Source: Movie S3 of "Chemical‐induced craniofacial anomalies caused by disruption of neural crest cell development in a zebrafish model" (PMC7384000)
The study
The authors expose zebrafish embryos to 12 chemicals known to be teratogens in mammals, and examine the head skeleton, eyes, otic vesicles, heart and expression of neural crest-related genes.

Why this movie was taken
It belongs to a set of heart movies, one per treatment plus untreated (E3 medium) and DMSO vehicle controls, used to examine heart shape and beating. This embryo was treated with retinoic acid (RA; 5 nM is the stated exposure concentration, DMSO the solvent). Wild-type (RIKEN WT) embryos were dechorionated and exposed from 4 hours post fertilization (hpf), with the solution replaced daily. Heart morphology and movement were examined at 72 hpf. According to the control movie's caption, samples were embedded in 3% methylcellulose and recorded under a stereomicroscope. Bright-field, single panel; no fluorescent marker or stain is described. The zebrafish heart has one atrium and one ventricle; neither is labelled here. No clock or scale bar is visible; frame interval is not stated, and many frames are repeats. For the analysis, beats were counted over 10 s.

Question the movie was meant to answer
What are the shape, size and beating of the heart in an RA-treated embryo, for comparison with controls?

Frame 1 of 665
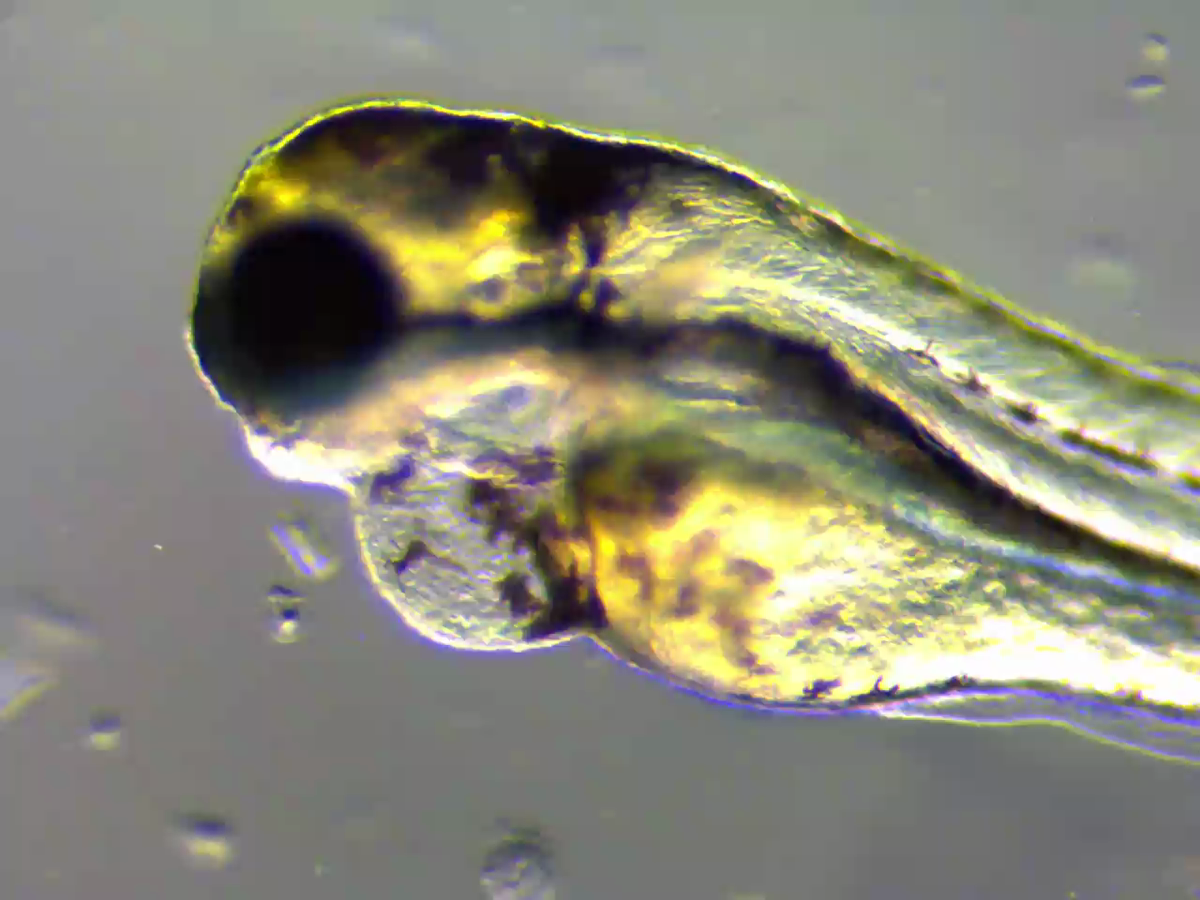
This zebrafish embryo, about three days old and lying on its side, carries its heart in the pericardial cavity beneath the head and just in front of the yolk. Normally, pacemaker cells at the venous inflow start each beat, the atrium contracts first, and after a delay at the atrioventricular canal the ventricle ejects blood toward the pharyngeal arches. By 72 hpf the tube has usually looped, setting the two chambers almost side by side.

Retinoic acid acts through nuclear receptors that switch genes on along the head-to-tail axis. In other zebrafish work the effect on the heart depends on dose: high early RA signalling can remove cardiac, especially ventricular, progenitors, while small increases can enlarge the pool [PMC3750112, PMC5125711]. Exposure here began at 4 hpf, before gastrulation. The movie asks what heart that leaves and how it beats.

The pericardial sac is already abnormal: it balloons below the throat as a translucent, probably fluid-filled bulge, consistent with pericardial oedema. Such fluid often accumulates when pumping is weak, but leaky or osmotically stressed tissue could also cause it. The lower jaw region looks short and barely projects, so the pharyngeal tissue may be affected too. Melanophores on the sac and along the yolk border hide part of the heart, and I cannot separate atrium from ventricle. One still frame says nothing about beating.

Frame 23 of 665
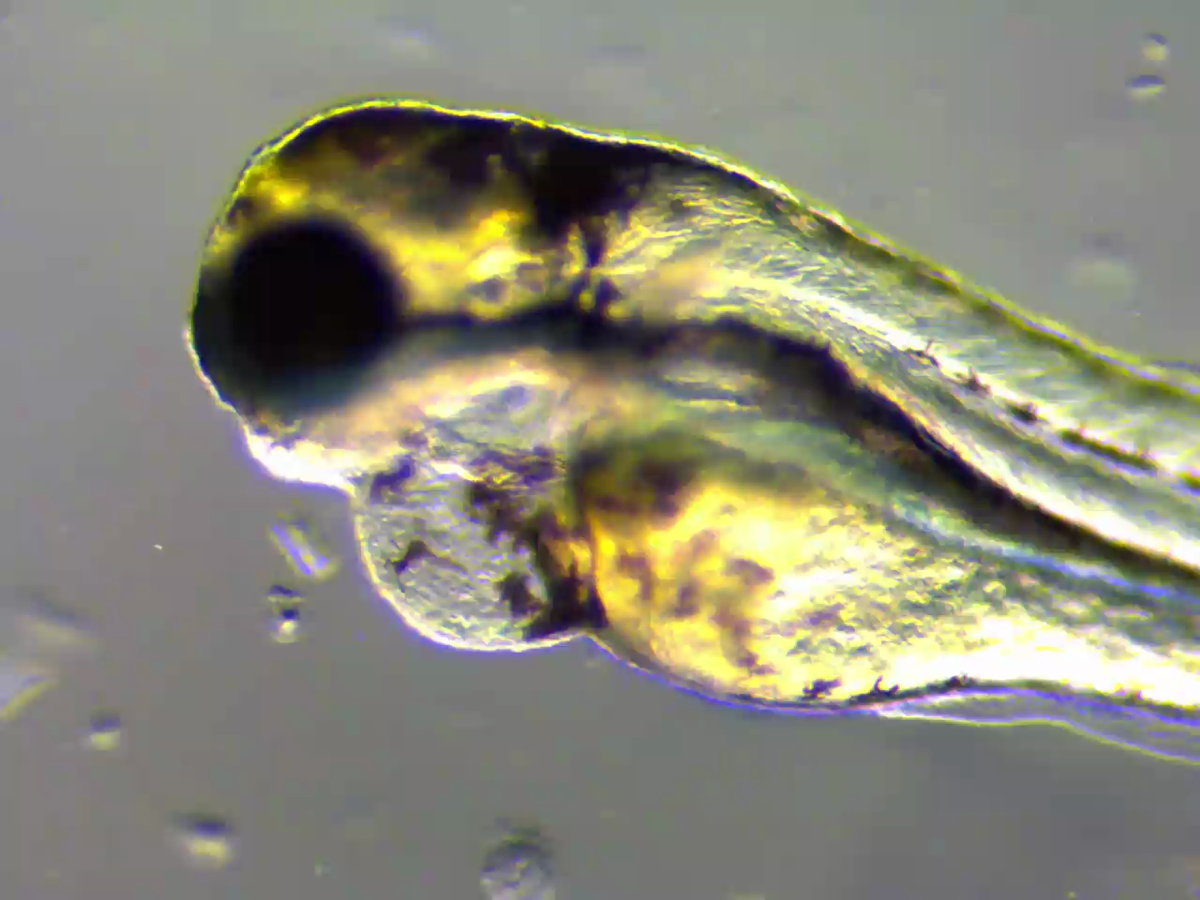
The heart is beating, and one filling and emptying falls in the first few frames. A small chamber along the roof of the sac, next to the yolk, is full at frame 3, with a smooth, pale lower edge hanging into the cavity, and has folded up into a narrow strip by frame 7. As it empties, the tissue just in front of it, toward the throat, moves the opposite way, sinking and extending forward. Two chambers exchanging blood would do this, but so would one contracting segment that tugs its neighbour.

The chamber then stays narrow through frame 23. Near-identical frames fill much of that time, so this pause cannot be read as a slow heart. The pericardial wall keeps its outline and its melanophores hold their positions, as expected if fluid separates a small heart from the skin. A heart lying along the roof, between pharynx and yolk, would fit a tube stretched between its arterial and venous attachments, though that is still a guess.

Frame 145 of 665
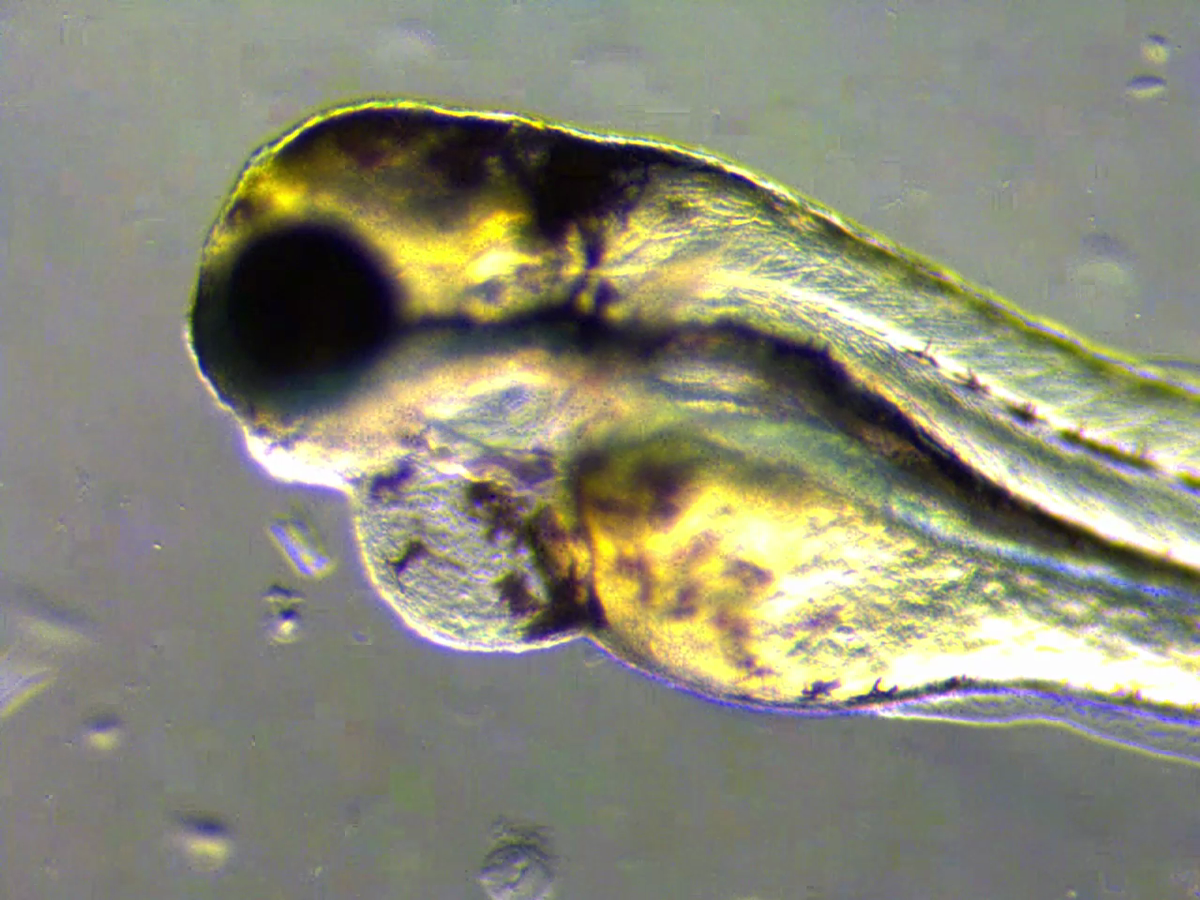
The heart keeps beating, filling and emptying six times in this interval, near frames 33, 53, 75, 95, 119 and 139. Each time the chamber nearest the yolk swells downward with a smooth lower edge, then shrinks into a folded strip: myocardial cells shorten together as calcium rises, then relax and let the chamber refill. The fillings come about 20 to 24 frames apart, so one pacemaker probably drives them. The current frame catches the chamber just after its fullest state, already drawing up.

The front part of the heart takes part in every beat. Its lower edge lifts and draws back toward the yolk as the rear fills, then sinks forward as the rear empties. This supports two segments working out of step, although passive tugging could contribute.

The moving heart occupies only the top of the sac, and the outer wall and its melanophores stay still, so most of the cavity is probably fluid. The part nearest the yolk should be the venous end, perhaps atrium, but nothing labels the chambers and I see no blood being ejected. Without a frame interval I cannot give a rate.

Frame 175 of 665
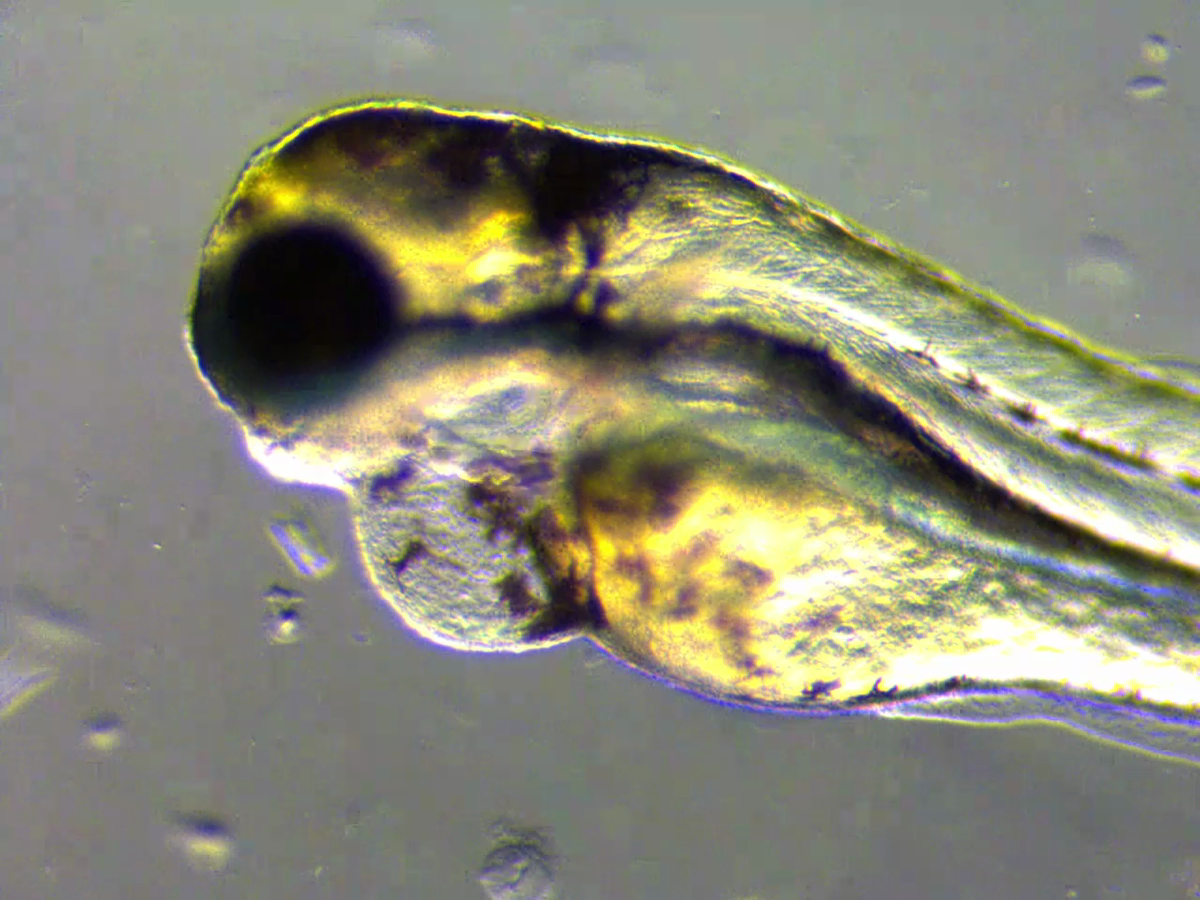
The heart completes one more filling and contraction, and the current frame catches the chamber nearest the yolk contracted. That chamber is full at about frames 165 to 167, then folds by 169 into a narrow strip against the roof of the sac and stays there. The return of this motion in the same place suggests that the pacemaker and the myocardium's contractile machinery still work, even though the heart's shape is abnormal.

The front part again lifts and draws back while the rear is full, then sinks as the rear folds. Each stroke displaces little, so output is probably low, but I cannot see blood being ejected. The sac wall and its melanophores stay put, as expected if fluid separates them from a small heart. The alternation fits an atrium and a ventricle, yet sampling this coarse cannot measure a delay between them. In other work, zebrafish embryos survive several days without circulation [PMC7554775], usually attributed to oxygen diffusing in, which could explain how such an embryo reaches 72 hpf.

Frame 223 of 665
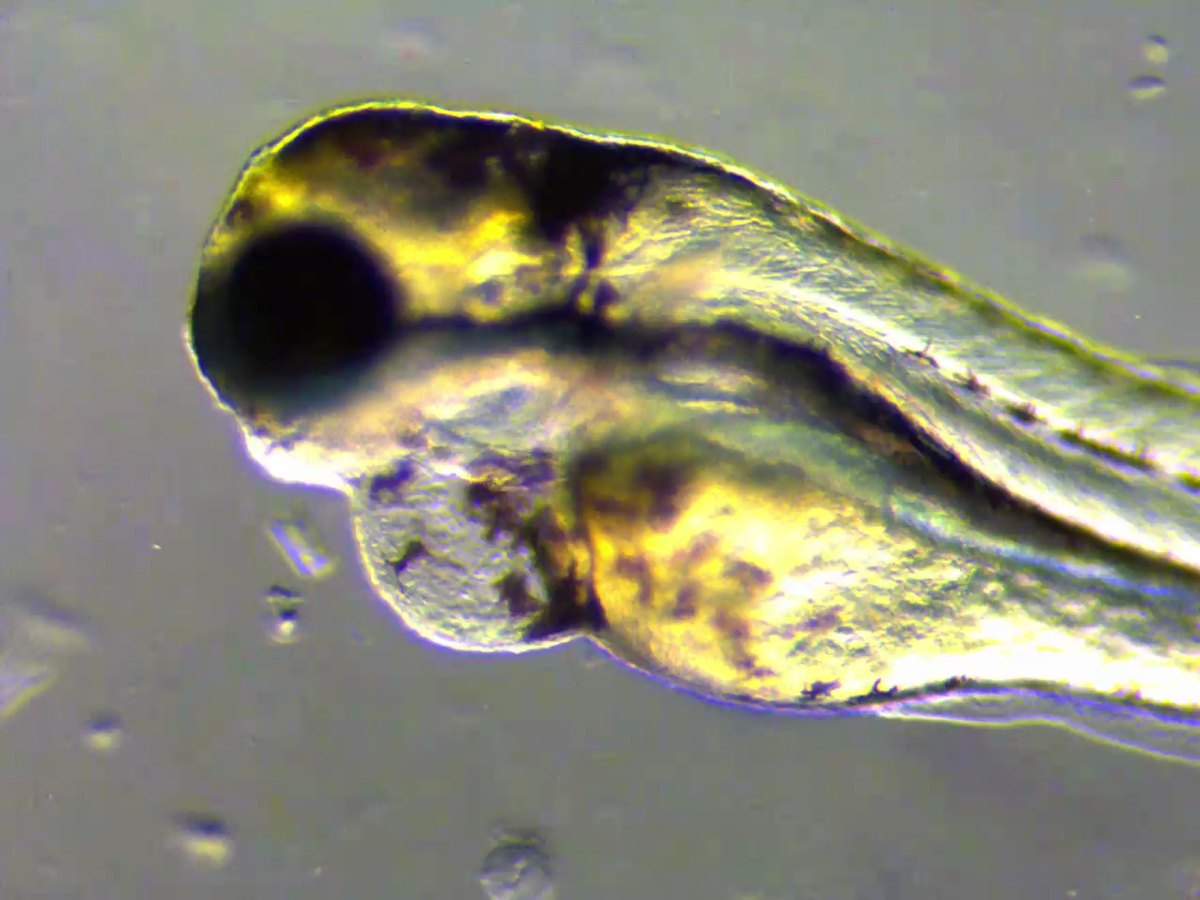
The heart completes two more filling and contraction cycles and is back in a narrow, folded state, much as at the start of the interval. The part nearest the yolk fills at about frames 183 to 187 and again at 205 to 211, its pale lower edge bulging into the sac each time before drawing back up against the roof. This repeated return to a similar shape supports organised contraction, probably driven by a working pacemaker, rather than random twitching of the myocardium. The two fillings lie about 22 frames apart, close to the earlier spacing, though without a frame interval that is not a rate.

The front part answers both beats, lifting and drawing back as the rear fills and sinking as it empties. So movement reaches both ends of the heart, although I cannot tell which end pulls and which is pulled. The swollen sac keeps its outline, so the strokes barely load its wall, and any fluid gain is too slow to see here.

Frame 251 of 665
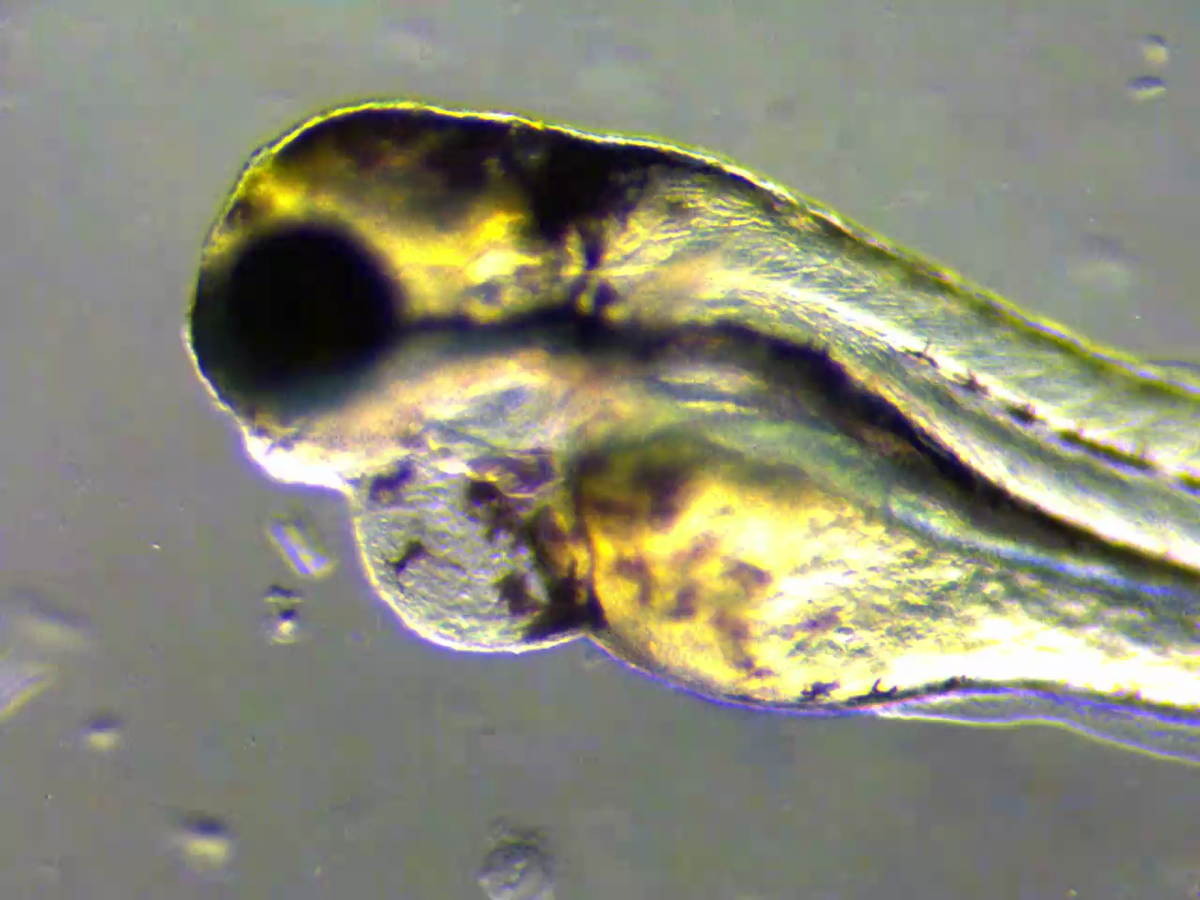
The heart fills, contracts and fills again over this interval, and the current frame catches the part nearest the yolk in its fuller state, with a smooth, pale lower edge reaching into the sac. That part fills at about frame 225, has drawn up against the roof by 231 and stays narrow until it refills at 249. Its low volume for so long could reflect poor venous return into a stretched chamber or slow relaxation of the myocardium, but repeated frames may distort the timing. The two fillings are about 24 frames apart, so the steady spacing holds.

The filled part has a faint reddish tint, which could be blood, although its colour resembles the melanophores nearby and no cells can be followed. The front part is lifted and drawn back at both fillings and lowered in between. That opposite phase is what a second chamber would show, but it does not prove that blood moves between them.

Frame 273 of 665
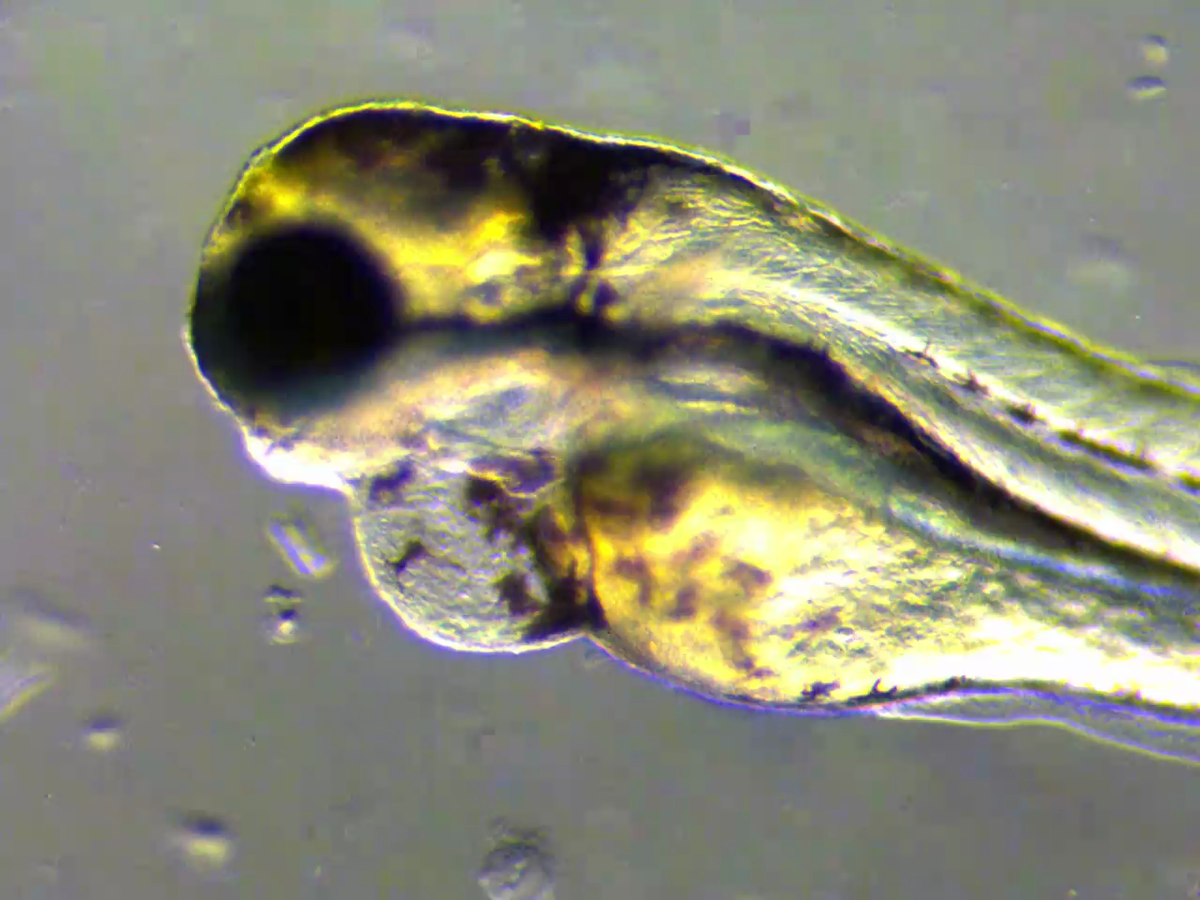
The heart completes one more contraction and refilling. The part nearest the yolk has folded up by frame 255, stays narrow for the middle of the interval, then refills at 269, with its pale edge again reaching down into the sac. Its myocardium is therefore still relaxing enough to take in volume after each contraction, whether blood enters under venous pressure, partly through elastic recoil of the wall, or by being displaced from the front part of the heart.

This filling follows the last by about 20 frames, close to the spacing of earlier beats, which favours a fairly steady pacemaker. Repeated frames still limit this judgement.

The reddish tint persists even when the chamber is narrow, so pigment or blood left behind could explain it. The front part sinks forward while the rear is narrow and lifts back as the rear refills, so the two ends keep their opposite phase.

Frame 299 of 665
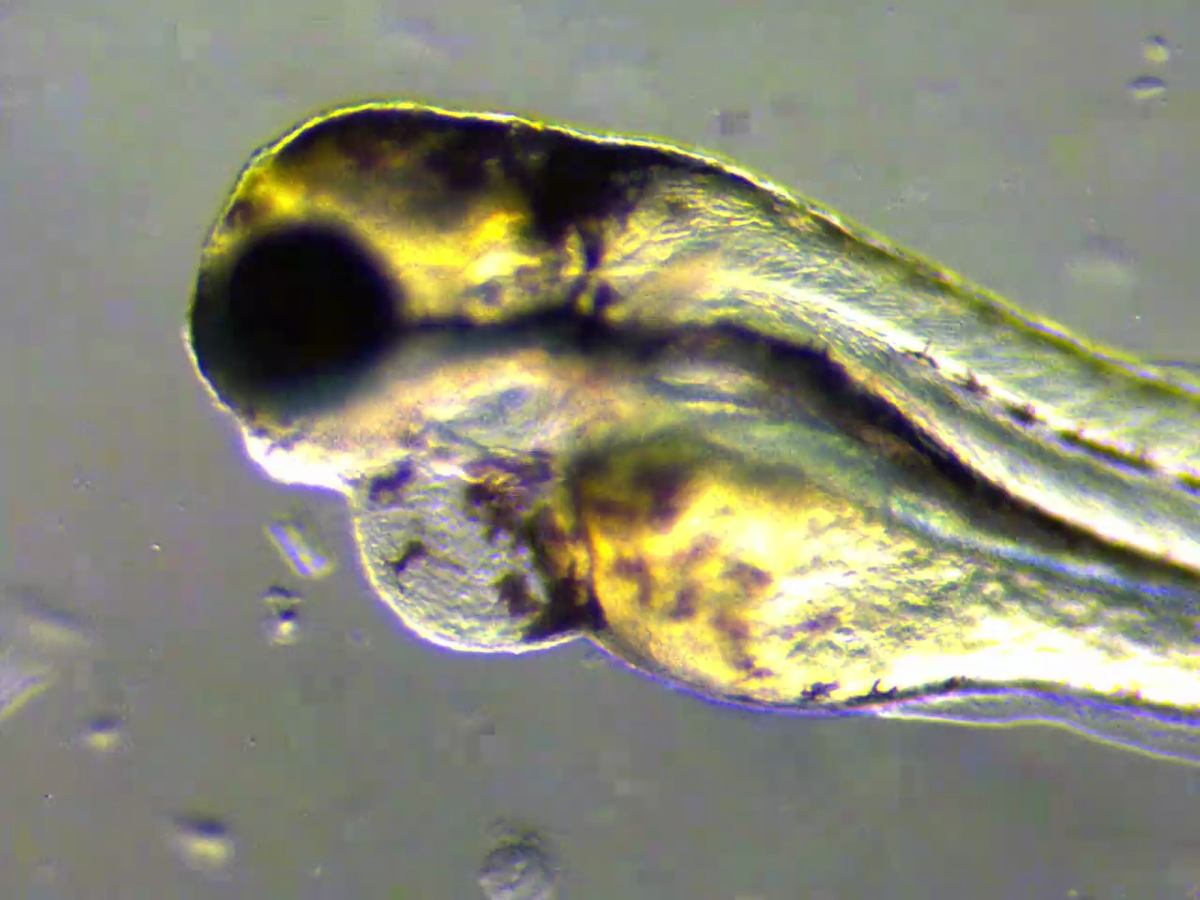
The heart contracts, refills and contracts again, and the current frame catches it narrow. The part nearest the yolk folds up against the roof of the sac by frame 275, regains its smooth, pale lower edge at about 289 to 293, then empties again from 295. The myocardium therefore still relaxes enough to refill between contractions, and the repeated shape change at one site again fits organised, pacemaker-driven beating.

This refilling comes about 20 frames after the last, so the rhythm remains steady.

The sac wall and its melanophores hold still through both contractions, so the small strokes still barely load the wall. The front part lifts during the filling and sinks with each emptying, moving farther than the rear edge does. A segment that moves the most is unlikely to be a wholly inert, dragged one, although bright-field shape alone cannot prove that it contracts.

